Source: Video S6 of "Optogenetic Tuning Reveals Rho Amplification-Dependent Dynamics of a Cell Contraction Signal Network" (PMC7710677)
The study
The authors combine live imaging of cultured human U2OS osteosarcoma cells, light-controlled perturbation of signalling proteins, and mathematical modelling to study how the small GTPase Rho, its activator GEF-H1 and the motor myosin control local cell contraction.

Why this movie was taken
It puts a real cell next to a computer simulation. Left: TIRF microscopy (imaging close to the attached cell surface) of a U2OS cell expressing a fluorescent Rho activity sensor (Rhotekin-GBD, which binds active Rho) and, at a low level, GEF-H1 C53R, an active mutant that does not bind microtubules. Right: Rho activity from a cellular automata simulation of reactions and diffusion, run with a low total GEF-H1 concentration and low-level random noise in the myosin component; it is displayed within a similar cell-shaped outline. Both panels use false colour; the paper gives no colour key. The printed clock is in min:s, 3 frames per minute, 00:00 to 22:00. Scale bar 10 µm.

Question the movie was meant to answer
How does Rho activity vary across the cell and over time at low GEF-H1, and how does the simulation compare with the real cell?

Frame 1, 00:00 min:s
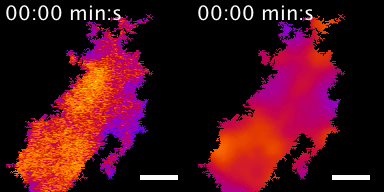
Active Rho is already unevenly distributed across the attached surface of this U2OS cell. Rho switches on when an exchange factor such as GEF-H1 loads it with GTP; active Rho then drives myosin II, mainly through Rho kinase, and the cortex contracts. Other work shows that active Rho can recruit more GEF-H1, a fast positive feedback, while myosin, which builds up more slowly, inhibits GEF-H1. Such a pair can produce pulses or waves. Microtubules normally hold much GEF-H1 inactive; the C53R mutant escapes them, so its low expression supplies a small active pool. The movie asks what dynamics that pool supports, and whether these reactions plus diffusion, with noise in myosin, reproduce them.

Assuming the warmer end of the unkeyed scale means more Rhotekin-GBD signal, Rho activity is high across the cell's broad end and in an elongated patch along one flank, but low along the opposite flank. Part of this could reflect how closely the membrane sits to the glass, so changes over time will be more telling. The simulation also has micrometre-scale domains, smoother and high at the broad end, but it is low where the cell's flank patch is high. With random noise, positions need not match. One frame cannot distinguish pulses from stable zones.

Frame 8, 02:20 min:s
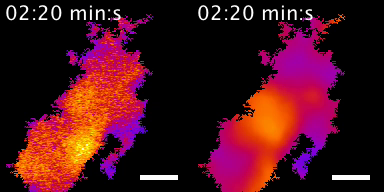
Rho is switching on and off locally within a minute or two, so the zones seen at the start are transient. The flank patch peaks around 00:40, spreads across the narrow half to the upper opposite flank by 01:00, then weakens. The broad end dips slightly meanwhile and recovers by 01:20, and a compact focus, several micrometres across, ignites beside the cleft at 02:00 and intensifies by 02:20. A fixed difference in membrane-to-glass distance cannot explain this reshuffling, although the core of the lower opposite flank stays low; only its upper border flickers on, for a single frame at 02:00.

Local ignition fits Rho recruiting more GEF-H1, and the fading fits delayed inhibition by myosin, but myosin is not shown here. The focus could be a new pulse or activity arriving from nearby; it brightens in place more than it visibly travels.

The simulation is similarly restless: its broad-end activity fades, returns, then breaks up as a larger, smoother mid-cell domain grows. Timescale is comparable; positions differ, as expected with random noise.

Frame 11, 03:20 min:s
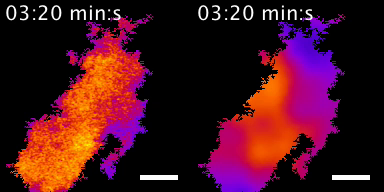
Rho activity is now spreading along the cell. Between 02:40 and 03:20, the mid-flank patch extends toward the narrow end, advancing several micrometres and joining the cleft and broad-end zones in one long band. The newly reached region becomes about as active as the patch behind it, so simple dilution by diffusion is a poor explanation. Active Rho probably recruits GEF-H1, and diffusion of the active components ignites neighbouring cortex; staggered independent ignition could look similar. The cleft focus meanwhile fades to 03:00 as activity spreads into the adjoining broad end, then partly rebounds by 03:20, so any inhibition building there is not yet enough to end the pulse. The lower opposite flank still stays low, perhaps through weaker contact with the glass or little active GEF-H1.

The simulated domain also stretches along the same flank, while its centre dims and leaves two lobes. That is the pattern expected when slower myosin inhibition catches up behind spreading Rho. The simulated broad end, however, falls as the real one rises: the behaviour matches, not the map.

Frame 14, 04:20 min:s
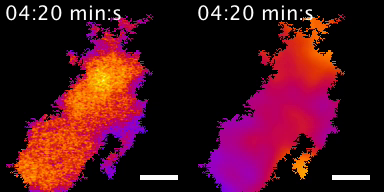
Rho activity is moving its peak from the cleft and broad end to the narrow half of the cell. The cleft focus, which ignited around 02:00, weakens by 03:40 and is gone by 04:00, while the region just reached near the narrow end flares within 20 s to a strong peak at 03:40. That zone then holds its strength, widens toward the upper opposite flank and tightens into a compact focus by 04:20. Decline in one place during a rise in another argues against uniform sensor bleaching or focus drift. It fits self-amplifying Rho activation followed by local myosin inhibition, although competition for scarce GEF-H1 could contribute. The lower opposite flank stays low.

In the simulation the two lobes separate and the middle dims. The flank lobe spreads into the narrow end by 04:00, and by 04:20 the far side of that end is active. That is about 15 µm in 20 s (0.7 µm/s), so separate ignition is as likely as travel. The other lobe brightens on both sides of the cleft, its far side most strongly at the tip, as if the modelled field were continuous across the gap and only cropped to the cell's shape. The real cell's activity broadens and refocuses rather than leaving so clear a trough.

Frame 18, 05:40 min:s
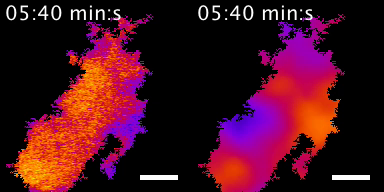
The Rho pulse in the narrow half of the cell is ending. Its compact peak is strongest at 04:40, eases but remains strong to 05:20, then fades by 05:40 as activity withdraws from the upper opposite flank, leaving a weaker band along the mid-flank. Having built up since about 03:20, the pulse lasted roughly two minutes, consistent with myosin inhibition arriving after Rho's self-amplification. The broad end flickers, then ends modestly stronger. Persistent activity between the two zones makes it hard to tell whether a wave moved or the balance shifted. The lower opposite flank remains low.

In the simulation, a clear wave runs from the narrow end down that opposite flank, covering about 20 µm in the last minute (roughly 0.3 µm/s), with the narrow end dimming behind it. It hugs the outline, but if the modelled field extends beyond that shape, the outline need not be guiding it. A separate focus rises at the broad end, apparently unconnected to this wave, probably as inhibition relaxes there. Between them, a deepening trough suggests lingering inhibition or GEF-H1 drawn elsewhere. The model thus travels more cleanly than the cell.

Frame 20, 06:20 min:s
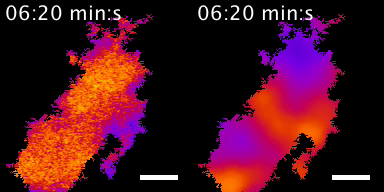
Rho activity is re-igniting in the narrow half of the cell soon after its last pulse faded. The residual mid-flank band strengthens by 06:00, then activity spreads across to the upper opposite flank by 06:20. If this is one front, it covers several micrometres in 20 s, close to the simulated wave's speed, although near-simultaneous ignition is possible. The 05:40 fade was therefore a partial lull: myosin inhibition probably relaxed enough for the remaining active Rho to recruit GEF-H1 again. The broad end loses its corner peak, then regains activity across more of its width. Both halves rise together, so competition for GEF-H1 is not dominating here. The lower opposite flank stays low.

In the simulation, the returning wave merges with weaker mid-flank activity into a curved band, enters the lobe beyond the cleft and encroaches on the old trough, which partly recovers. The narrow end deepens into a new trough, as expected if inhibition trails the wave. Again, the timescales match but the maps differ.

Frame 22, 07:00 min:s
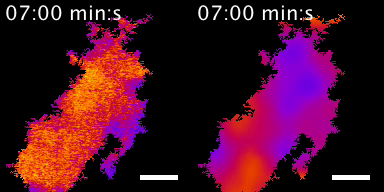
Inhibition now seems to be catching up at the centre of the cell's narrow-half pulse. Active Rho reaches the edge of the upper opposite flank by 06:40, then by 07:00 the middle dims, leaving a strong mid-flank zone and a small patch at that far edge. This resembles the simulation's split at 03:20 and fits Rho spreading outward while slower myosin inhibition builds where activation came first. The real centre only falls to an intermediate level, so this is a partial clearing. The broad end's corner brightens at 06:40 and then softens; the lower opposite flank stays low.

The simulated curved band collapses faster, mostly by 06:40. Its cleft side fades, leaving a remnant at the lobe's tip, while its flank side moves into the old trough, which has probably recovered. The broad-end focus extends inward to meet it, and inhibited cortex probably stops them going further. A projection at the narrow end reignites beside the lingering trough, suggesting recovery is uneven.

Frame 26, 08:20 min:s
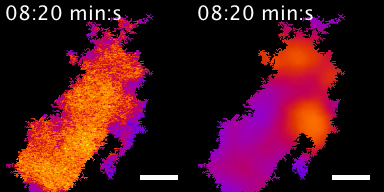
Rho activity is crossing from the mid-flank to the cleft side of the cell, where it re-ignites about six minutes after the first cleft focus. The far-edge patch fades by 07:20 and the mid-flank zone briefly strengthens, then activity broadens toward the cell's centre by 07:40. The cleft side rises by 08:00, and by 08:20 a strong band joins mid-cell to the broad end, while the broad end's flank-side shoulder weakens. Recovery from myosin inhibition probably made the cleft cortex excitable again, though spread from either neighbouring zone could have triggered it.

In the simulation, activity spreads from the tip into the narrow end, so the old trough there has recovered, while the broad-end focus peaks at 07:20 and decays. A separate focus ignites above the cleft between 07:40 and 08:20, largely in place. It spreads into the lower opposite flank, which stays low in the real cell; that cell probably has lasting regional differences absent from the model.

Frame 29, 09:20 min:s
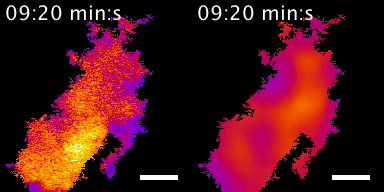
Rho activity is now firing as the strongest pulse so far on the cleft side of the cell. The band present at 08:20 sharpens into an intense focus by 08:40, elongates along the cleft margin by 09:00, and by 09:20 its peak lies a few micrometres nearer the broad end. This fits GEF-H1-driven self-amplification in recovered cortex with limited spread, though uneven growth could also shift the peak. The narrow half stays active until the focus has ignited, then its centre and upper opposite flank fade together by 09:00, leaving the mid-flank. Myosin inhibition probably ends activity there, but the focus may also be drawing scarce GEF-H1 away.

The simulated focus peaks at 08:40, then spreads through mid-cell as its starting area dims. Activity joins a separately rising broad-end band, partly encircling a quieter patch by 09:20, while a trough forms along the flank near the narrow end. The model redistributes activity; the cell concentrates it. Its lower opposite flank remains low.

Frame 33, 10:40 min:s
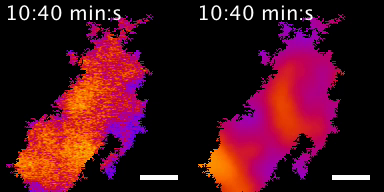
The cleft pulse is shutting down after its strongest moment. Active Rho stretches along the margin into the broad end by 09:40, then tightens into the most intense focus so far at 10:00. It drops by 10:20, while still the brightest zone, and reaches a moderate level by 10:40. From ignition at 08:20-08:40 the strong phase lasts about two minutes, fitting self-amplification until delayed myosin inhibition overtakes it. The local collapse argues against simple bleaching. The mid-flank zone stays active while the focus is still strong, which weakens my earlier suggestion that the focus was starving the narrow half of GEF-H1. By 10:40 activity is shared among mid-flank, cleft and the broad-end corner, while the opposite flank above the cleft has become quiet.

In the simulation, the partial ring breaks up by 09:40. One part moves into the quiet broad-end corner at roughly 0.25 µm/s and intensifies there, with a trough behind it. By 10:20 the former flank trough has re-ignited, then its activity shifts inward as an arc. Recovered cortex probably steers these waves; the cell's pulse mostly dies in place.

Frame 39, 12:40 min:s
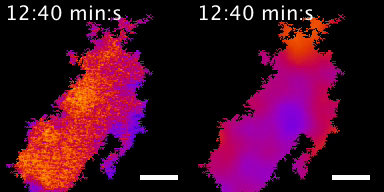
Rho activity is leaving the cleft margin of the cell but holding elsewhere. The remaining cleft signal weakens to 11:00, and at 11:20 a patch flares next to it in the broad end, several micrometres away. Both are gone by 11:40 and the cleft has not re-ignited by 12:40, as expected if myosin inhibition lingers there. The mid-flank zone swells toward the narrow end by 11:40, then contracts to a compact focus by 12:40 while the upper opposite flank dims. This zone outlasts the roughly two-minute pulses. Weaker local inhibition or more active GEF-H1 could sustain it, though closer contact with the glass could raise its apparent level. The broad end also stays active.

In the simulation, the corner wave turns back across the broad end, covering about 11 µm in a minute (roughly 0.2 µm/s), reaches the cleft margin by 12:00 and dies by 12:20, probably because the cortex ahead is still inhibited. The arc collapses into a mid-cell trough, and the recovered narrow end ignites separately at 12:20. Between waves, the model becomes quiet over most of its area; the cell does not.

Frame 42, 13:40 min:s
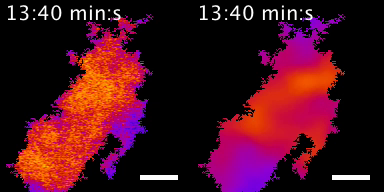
Rho activity is spreading out of the persistent mid-flank zone into the cell's narrow half. The compact focus first lengthens toward the narrow end by 13:00, then widens into mid-cell by 13:20, and by 13:40 reaches the upper opposite flank, with a weaker extension toward the cleft. Recovered cortex there has probably become excitable again, so active Rho can recruit GEF-H1. The starting area stays active, with no trough behind the front, so inhibition seems weak or late there. The broad end meanwhile retreats toward its corner, and the lower opposite flank stays low.

In the simulation, the narrow-end pulse moves about 10 µm to the upper opposite flank by 13:20 (roughly 0.25 µm/s), leaving a trough. A separate focus ignites at the broad end's flank-side shoulder by 13:00, then shifts along the flank toward mid-cell. Their activity joins across the former mid-cell trough by 13:40, showing recovery within about a minute. The broad end, recently crossed by a wave, becomes quiet.

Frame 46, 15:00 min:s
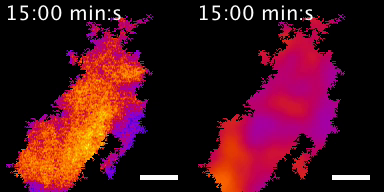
Rho activity now makes its clearest apparent journey across the real cell, from the narrow half to the cleft. It peaks in the middle of the narrow half at 14:00, stretches toward the cleft by 14:20 and peaks on the cleft margin at 14:40. That is about 16 µm in 40 s (roughly 0.4 µm/s), somewhat faster than the simulated waves; the cleft margin was already brightening at 14:00, so early ignition there may have helped. The narrow half dims afterward, leaving a patch at the upper opposite flank, as delayed myosin inhibition would predict. Cleft pulses have now ignited near 02:00, 08:20 and 14:20, suggesting a recovery cycle of about six minutes, though three events are few. The lower opposite flank stays low, apparently unexcited even beside this strong pulse.

In the simulation, the joined activity sweeps into the broad end, quiet since about 12:20 and probably recovered. It partly merges with a small focus ahead of it, then reaches the outer corner by 15:00, leaving a trough where it came from. The two panels now share a broad direction of travel, but the real cell retains more activity behind its peak.

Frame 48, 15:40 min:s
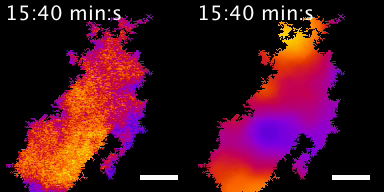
The cleft pulse is drifting toward the broad end of the cell while Rho activity fades behind it. The centre of activity moves about 6 µm along the cleft margin between 14:40 and 15:40, with the narrow-half side weakening first and a second focus building nearer the broad end. The 08:40 pulse shifted the same way, so a regional bias, perhaps in myosin inhibition or available GEF-H1, may steer it. The upper opposite flank and centre of the narrow half quieten, probably through delayed inhibition. A modest mid-flank patch remains, again the zone that clears least. The cleft pulse has not yet collapsed, and the lower opposite flank stays low.

In the simulation, the narrow end ignites by 15:20 and intensifies by 15:40, well separated from the broad-end wave, probably because its cortex has recovered and noise can trigger it. A weak mid-cell band shifts about 6 µm to the flank edge. The broad-end wave moves from its corner toward the cleft side, while the mid-cell trough deepens below anything in the real cell's centre. If both panels are scaled alike, that suggests stronger inhibition or depletion of active GEF-H1 in the model.

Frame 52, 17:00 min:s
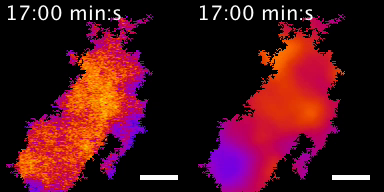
Rho activity is returning from the cleft to the narrow half of the cell as the cleft pulse ends. The drift toward the broad end reverses: active Rho tightens into an intense focus midway along the cleft margin at 16:00-16:20, its centre moving back about 5 µm, then falls by 16:40. Ignited at about 14:20, this pulse stayed strong for about two minutes, like the previous one, which supports a reproducible delay before myosin inhibition wins, although it dipped briefly at 15:40. A band reaches mid-cell by 16:40 and peaks in the narrow half by 17:00, about 12 µm away (roughly 0.3 µm/s if one front). The persistent mid-flank zone could also have seeded it, now that cortex quiet since about 15:00 has probably recovered. The lower opposite flank stays low.

In the simulation, narrow-end activity spreads down the upper opposite flank and fades at its origin, while separate mid-cell activity strengthens and forms a focus above the cleft. The mid-cell trough refills within about 80 s; the broad-end wave dies toward the cleft side, leaving a deep trough absent from the cell.

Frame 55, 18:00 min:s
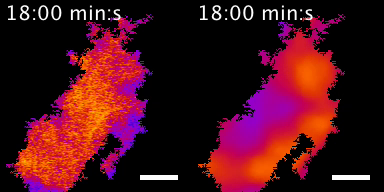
The cell's narrow-half Rho pulse crests and begins to soften, while the cleft margin just vacated stays subdued, as expected if myosin still inhibits GEF-H1 there. Active Rho is strongest at the centre of the narrow half at 17:20, shifts toward the mid-flank by 17:40, then weakens at the narrow-end side by 18:00, leaving a broad band from the mid-flank toward the top of the cleft. No deep trough follows, so inhibition remains partial. The broad-end corner stays active and the lower opposite flank low.

In the simulation, narrow-end activity crosses about 8-10 µm to the upper opposite flank (roughly 0.15 µm/s). The focus above the cleft spreads into mid-cell by 17:20, reaches the cleft margin, then divides between the lower opposite flank and the cleft side of the broad end, which was already moderately active. The broad-end corner ignites separately by 17:40, and the old trough there refills, suggesting recovered cortex. A new trough spans the mid-flank, exactly where the real cell rarely clears.

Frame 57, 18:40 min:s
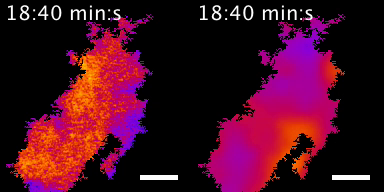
Rho activity is retreating to the flank in the cell's narrow half. The band across mid-cell gathers into a broad focus by 18:20, then its centre and cleft side dim. By 18:40 active Rho is concentrated along the flank edge, reaching several micrometres further toward the narrow end. That edge was moderately active at 18:00 and weaker at 18:20, so re-ignition in place is as plausible as a travelling front. Myosin inhibition is probably catching up mid-cell, while the mid-flank again resists clearing. The broad-end corner holds steady; the lower opposite flank stays low. A six-minute recovery cycle would predict the next cleft pulse near 20:40.

In the simulation, the upper-opposite-flank pulse shrinks against the outline and a trough fills the narrow end, so inhibited cortex behind it probably keeps it from returning. Cleft activity fuses into one band by 18:20, then contracts around the top of the cleft. The broad-end corner pulse dies within about a minute and becomes a trough, while the mid-flank trough partly refills, consistent with fading inhibition.

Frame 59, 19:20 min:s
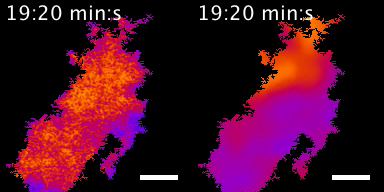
Rho activity is spreading from the flank across the cell's narrow half instead of staying confined there. By 19:00 the active zone has moved inward, and by 19:20 it reaches the upper opposite flank, about 10 µm in 40 s (roughly 0.25 µm/s, if one front). Mid-cell cortex that had dimmed only at 18:40 responds, so its inhibition was shallow. The flank edge nearest the narrow end fades behind the spread, as delayed myosin inhibition would predict, while the mid-flank again stays active. The cleft margin weakens further, the broad end remains moderately active, and the lower opposite flank stays low.

In the simulation, the cleft band collapses by 19:00 and the upper-opposite-flank remnant fades. The narrow end, a trough at 18:40, ignites strongly by 19:20 along its flank and at its tip. A mid-cell trough separates it from the cleft, so no wave arrived from there; the fading remnant or myosin noise may have seeded it. GEF-H1 released by the collapsing pulses could have helped.

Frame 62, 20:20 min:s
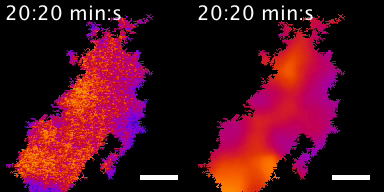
Inhibition is clearing Rho activity from the opposite-flank side of the cell's narrow half, so the spread seen at 19:20 was short-lived. The upper opposite flank dims by 19:40 and stays quiet, and the centre of the narrow half falls back too, leaving the cell at about its quietest so far. The mid-flank focus persists, hardly changed. This repeats the retreat of 18:40. Its steady level, while neighbouring cortex rises and falls, could mean weak inhibition there, but it could equally be a fixed contribution such as closer contact with the glass; nothing here shows that it starts the excursions. The broad-end corner strengthens modestly. Cortex between mid-flank and cleft brightens slightly, but no cleft focus has formed, so the prediction for about 20:40 remains untested.

In the simulation, the narrow-end pulse peaks at 19:40 and shrinks to a weak focus by 20:20. The broad end, a trough at 19:20, ignites by 20:00 in two separate foci, then fills most of its width. Quiet mid-cell lay between it and the narrow end, so recovery from inhibition plus noise probably triggered it locally. A weak mid-cell bridge appears afterward.

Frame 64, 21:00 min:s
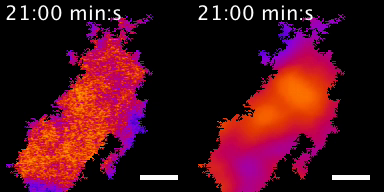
Rho activity is returning to the cleft margin of the cell, but without the intense focus that a strict six-minute cycle predicted for 20:40. Between 20:40 and 21:00, active Rho spreads across the broad end and into a band linking the mid-flank to the cleft, so this cortex has probably recovered from myosin inhibition. The response is so far broad and moderate, which makes the timing suggestive but the cycle less regular than I proposed. A patch also re-ignites at the upper opposite flank by 21:00, across a dimmer centre, so separate ignition is as plausible as spread. The mid-flank stays active and the lower opposite flank low.

In the simulation, the broad-end pulse collapses within about a minute of igniting, leaving a trough by the cleft. The weak narrow-end focus moves about 6 µm inward and strengthens, leaving a deep trough behind, while the weak mid-cell bridge feeds or seeds a second focus near the mid-flank. Probably, recovered mid-cell cortex lets both grow, perhaps helped by GEF-H1 released from the broad end.

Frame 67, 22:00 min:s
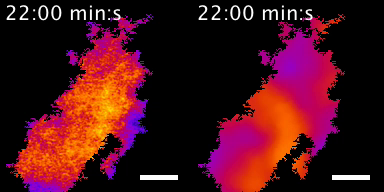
Rho activity fires at the cell's cleft margin after all, then spreads into the narrow half. A focus forms there by 21:20; by 21:40 activity extends past the top of the cleft, and by 22:00 it peaks mid-cell, about 11 µm away (roughly 0.27 µm/s if one front). Cleft ignitions now recur at six to seven minutes, as slow recovery from myosin inhibition could explain, but the interval varies and this pulse is the weakest of the four. It travels out instead of collapsing in place, and its starting area only softens. The core of the lower opposite flank never joins in.

In the simulation, the narrow-half focus disperses and becomes a trough, while the cleft margin, quiet at 21:00, ignites by 21:40 and joins flank activity in a curved band by 22:00.

Overall, the model reproduces the pulses, approximate speeds and minute-scale recovery, though its local activity turns over faster. It lacks the cell's shallow troughs, persistent mid-flank and silent flank, which probably reflect regional differences it omits: in the model every region averages out to nearly the same level, while the cell's map of active and quiet zones persists.

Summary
Active Rho probably recruits more GEF-H1, making its activation self-amplifying, until slower myosin inhibition shuts it down and the cortex must recover. This movie shows only the Rho sensor; in the study's Rho-myosin movie (Video S3), myosin follows Rho by about 45 s, close to the published 40 s (PMC13646499). In the U2OS cell, Rho activity flickered and shifted over minutes on a raised background. The cleft margin ignited near 02:00, 08:20, 14:20 and 21:20; the second and third pulses stayed strong for about two minutes. The narrow half re-ignited at 06:20, soon after its previous pulse faded. Some activity appeared to travel, from the narrow half to the cleft at 14:00-14:40 and back by 17:00, at roughly 0.3-0.4 µm/s, although staggered ignition could look similar. The mid-flank stayed nearly constant; the core of the lower opposite flank stayed low. The simulation made smoother waves, mostly 0.15-0.3 µm/s, which left troughs and re-entered recovered areas within minutes.

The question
The movie answers this partly. At low GEF-H1, Rho activity is uneven and dynamic: micrometre-scale pulses, apparent propagation and recovery, over lasting regional differences (compare 00:00, 06:20, 12:40 and 22:00). The simulation reproduces domain size, approximate speed and minute-scale renewal, but local activity loses its memory within about a minute, against several minutes in the cell. Both panels show a band from flank to cleft at 22:00, probably by chance, because the maps differ at 12:40 and 18:00, as random noise allows. The model clears more completely and lacks fixed zones: each region averages to nearly the same level. Its activity is continuous across the cleft, so it was probably computed on a wider field and cropped, and the outline should not be read as guiding its waves. Without a colour key, trough depth can be compared only qualitatively. One cell, with no high-GEF-H1 comparison or myosin signal in this movie, cannot establish dose dependence or mechanism.

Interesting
1. The core of the lower opposite flank stays low even beside strong cleft pulses (14:40, 22:00); only its upper border flickered, most clearly at 02:00. It may lack GEF-H1, contain more inhibitory myosin or touch the glass poorly. The persistence is clear, the cause uncertain. Image a membrane marker, GEF-H1 and myosin together, then activate GEF-H1 there with light.

2. The mid-flank stays active at an almost fixed level while cortex beside it rises and falls, and it does not measurably lead the narrow half. Weak inhibition could sustain it, but so could closer contact with the glass; a pacemaker role is unproven. A membrane marker would separate these. Then locally inhibit Rho there and see whether the excursions stop.

3. Cleft pulses recur every six to seven minutes, although the narrow half re-ignites sooner and less regularly. Recovery may be slower at the cleft, or its concave edge may favour ignition. Four events make this suggestive only. Record longer, compare intervals with randomised data, deliver paired light pulses and vary cell shape on micropatterns.

